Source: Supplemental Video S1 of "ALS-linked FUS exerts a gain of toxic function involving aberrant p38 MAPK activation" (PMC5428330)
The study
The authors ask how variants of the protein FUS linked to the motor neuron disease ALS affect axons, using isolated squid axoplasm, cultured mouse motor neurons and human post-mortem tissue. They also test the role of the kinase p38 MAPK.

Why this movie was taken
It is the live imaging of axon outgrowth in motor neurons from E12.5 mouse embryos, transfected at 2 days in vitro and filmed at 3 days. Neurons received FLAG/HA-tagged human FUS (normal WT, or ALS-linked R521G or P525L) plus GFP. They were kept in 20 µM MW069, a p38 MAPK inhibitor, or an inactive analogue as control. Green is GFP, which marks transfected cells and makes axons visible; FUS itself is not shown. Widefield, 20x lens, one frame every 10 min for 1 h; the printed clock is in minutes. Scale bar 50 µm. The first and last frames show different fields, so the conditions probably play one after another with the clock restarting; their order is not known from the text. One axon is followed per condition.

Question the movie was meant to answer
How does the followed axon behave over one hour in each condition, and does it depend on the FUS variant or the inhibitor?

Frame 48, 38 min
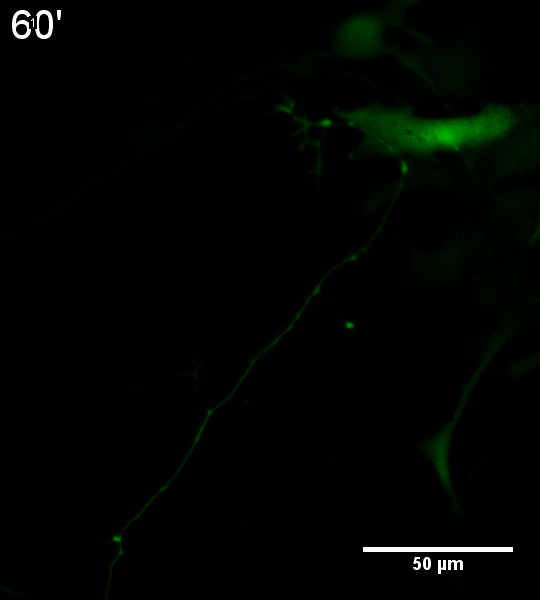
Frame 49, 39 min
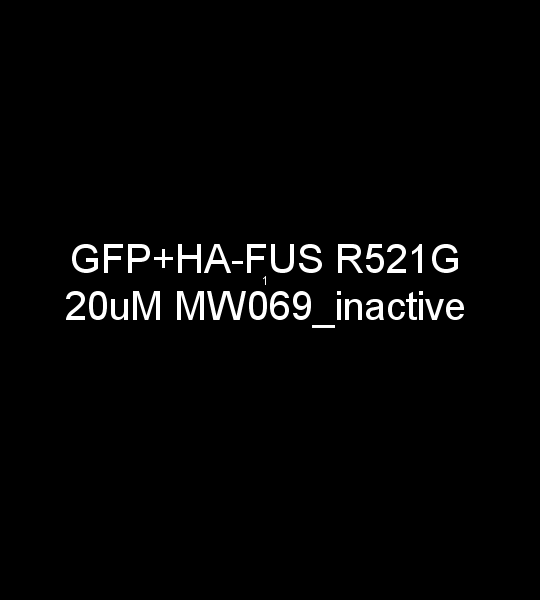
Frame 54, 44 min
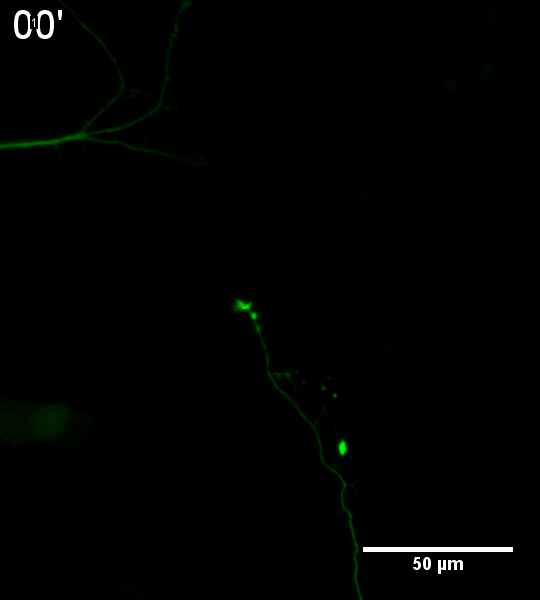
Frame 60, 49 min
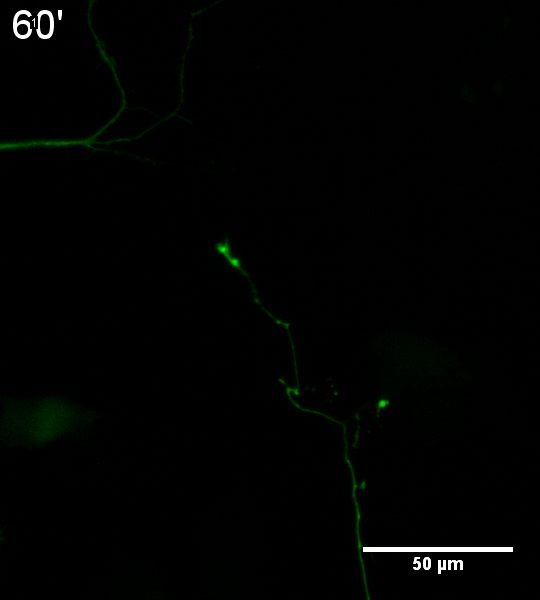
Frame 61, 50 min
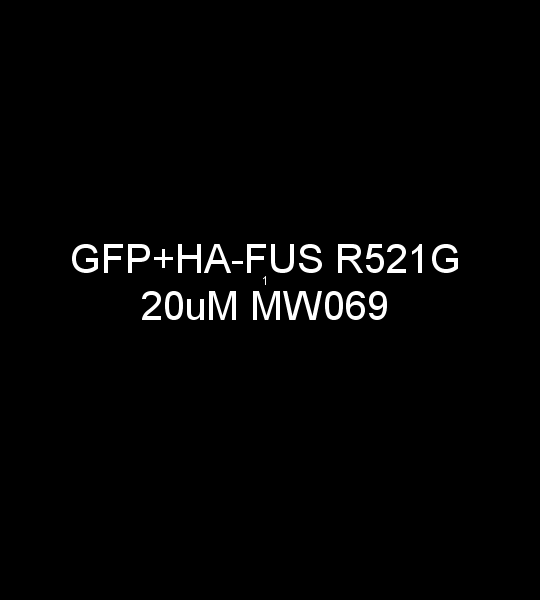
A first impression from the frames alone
A tethered axonal body is carried to the margin of another cell behind a small leading bead while its tail fragments. Frames: the body is compact and nearly still until about 20 min, is drawn out by 40 min with a tail toward the axon, and by 60 min lies about 20 µm away at the faint cell's edge, smaller, with a beaded tail separated from it. A small bead sits ahead of it on the same line. Inference: this could be removal of axonal material by a neighbouring cell, a pulled nanotube-like thread, or a tethered bulb recoiling along its own filament. The late onset and the leading bead favour pulling from the cell side. The followed axon remains unbroken, so transfer would be local.

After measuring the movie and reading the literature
Axon fragment dragged to a retreating neighbour cell
In one mouse motor neuron culture, a bright blob tied to an axon by a thin thread stayed nearly still until the edge of a neighbouring cell began to draw back; the blob then moved about 18 µm to that edge and its thread broke, but this was seen once, a similar blob in another clip went the opposite way, and nothing shows the cell swallowed it.

This is one event, in one of six clips. Force, contact, shared focal plane and uptake could not be tested, and the only comparable body in the movie moved the opposite way.

Beside the axon of a mouse motor neuron expressing FUS R521G, kept in the inactive drug analogue, lies a bright oval body about 6 µm long. A slack thread ties it to the shaft, and a second faint filament points away from it. A bead of about 2 µm2 lies 17.5 µm ahead, near the margin of a large, faint cell.

For 20 minutes the body hardly moves (1.9 and 0.5 µm). Then the cell's margin reverses and withdraws about 8 µm, whichever threshold is used, with the bead staying 1.7-4.5 µm from it. The body now moves 3.8, 4.3, 8.3 and 2.1 µm per interval. Its thread straightens, the shaft bends to a point at the root, and the body stretches to 9 µm. By 50 minutes the thread has broken into beads, the point has gone, and body and bead have met at the process tip. The axon stays whole. Drift is at most 1.5 µm, and a second bead nearby does not go to the cell.

The observation is therefore sound. A pull from the cell side is the likeliest cause here, at about 55%, because onset matches the margin's reversal and the axon's tether opposes the motion. Several measurements speak against it: the body travels twice as far as the margin retreats, the bead starts before the retreat, the shaft itself shifts about 10 µm toward the cell, and its earlier natural bend is as large as the later kink. In the P525L clip with active inhibitor, a similar body with a small bead left a faint cell's margin and went about 23 µm toward the axon, while that margin moved at most 3 px. Tethers alone can evidently move such bodies.

Removal by the cell is not shown. The cell brightens more than fivefold, but before the body moves, and gains more signal than the body loses. The body dims by 46%; bodies elsewhere dim by 36% and 72% without visible transfer.

The paper measures only outgrowth speed, and this clip is absent from Figure 4. Microglial nibbling of axons, the nearest opened result, and retraction of lamellae with debris are published. A still-tethered bulb drawn off by a retreating margin I did not find, in a limited search. It is a modest new case of known behaviour, with no link to FUS or p38 established.

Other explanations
(1) A filament of the neuron itself (old branch or retraction fibre) anchored ahead shortens and reels the body along it: 30%. FOR: filaments leave both ends of the body; it explains travel beyond the margin's retreat; in P525L + MW069 a body at a faint cell's margin goes 419,300 to 413,306 to 344,325 px, about 23 µm in one interval along its thread toward the axon, though identity across that interval is inferred. AGAINST: does not predict onset at the margin's reversal.
(2) Self-propelled fragment, lengthening collateral tip, or passive carriage by the straightening axon: 10%. FOR: the bead moves early and the shaft shifts about 10 µm. AGAINST: smooth body, no growth cone; the second bead moved only 4.3 µm.
(3) Drift, focus or chance crossing in different planes: 5%. Drift at most 1.5 µm and bead focus constant; shared plane not testable.
(4) GFP transfer as the cause of the cell's brightening: not supported. Brightening starts before the body moves, and the gain (about 26k) exceeds the body's loss (about 10k). New GFP expression, rounding or focus are likelier. Body dimming is not evidence either: a free body in WT + MW069 loses 36% in 30 min and a tethered one in P525L + MW069 loses 72% in 60 min, against 46% here.
(5) FUS- or p38-dependence: cannot be tested with 1 event; the related configuration occurs with the other mutant plus active inhibitor.

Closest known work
Nearest: PMC5964317 (opened): microglia take small presynaptic and axonal pieces (about 250 nm) from intact neurons and stretch spines on contact in slices. Same: local removal from a living axon, contact deforming a neurite. Differs: much smaller pieces, identified microglia, uptake shown. Left as new: one roughly 6 µm tethered bulb, drawn off as an unidentified cell's margin retreats, uptake unseen.
PMC7963485 (opened): microglia in Xenopus gain fluorescence after contact with labelled axons. Differs: in vivo, pH-stable label, transfer shown.
PMC7481337 (opened): cultured astrocytes extend lamellae and reorient toward laser-killed cell debris. Differs: extension toward a dead cell; no tethered axonal body.
PMC6427835 (opened): microglial lamellipodia extend, then contract and retract with myelin debris. Same: retraction with cargo. Differs: no axon tether.
PMC8079151 (opened): C. elegans glia engulf pieces of living sensory endings. Differs: organism, uptake shown.
PMC6214901 (opened, opening passages): phosphatidylserine marks degenerating axon segments; no pulling in what was read.
PMC10227080 (not opened; abstract opening): Drosophila glia degrade axon debris.

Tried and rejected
GFP transfer as the cause of cell brightening: rejected on timing and amount. Body dimming as evidence of uptake: rejected. Drift: rejected. Bead towing the body at fixed spacing: rejected, gap 17.5 to 1.8 µm. General attraction of debris to the cell: rejected, a second bead did not go. General rule that cells pull such bodies: not supported, 1 of 2. Shaft offset as a measure of tension: not usable, 7.8 px at 0 min against 5.7 px at 30 min. Length/chord ratios: not used, the automatic tracing ended at different points at 40-60 min. Summed signal right of the axon: not used, objects leave the window at 50-60 min. Mutant- or drug-specificity: no support in the clips viewed.

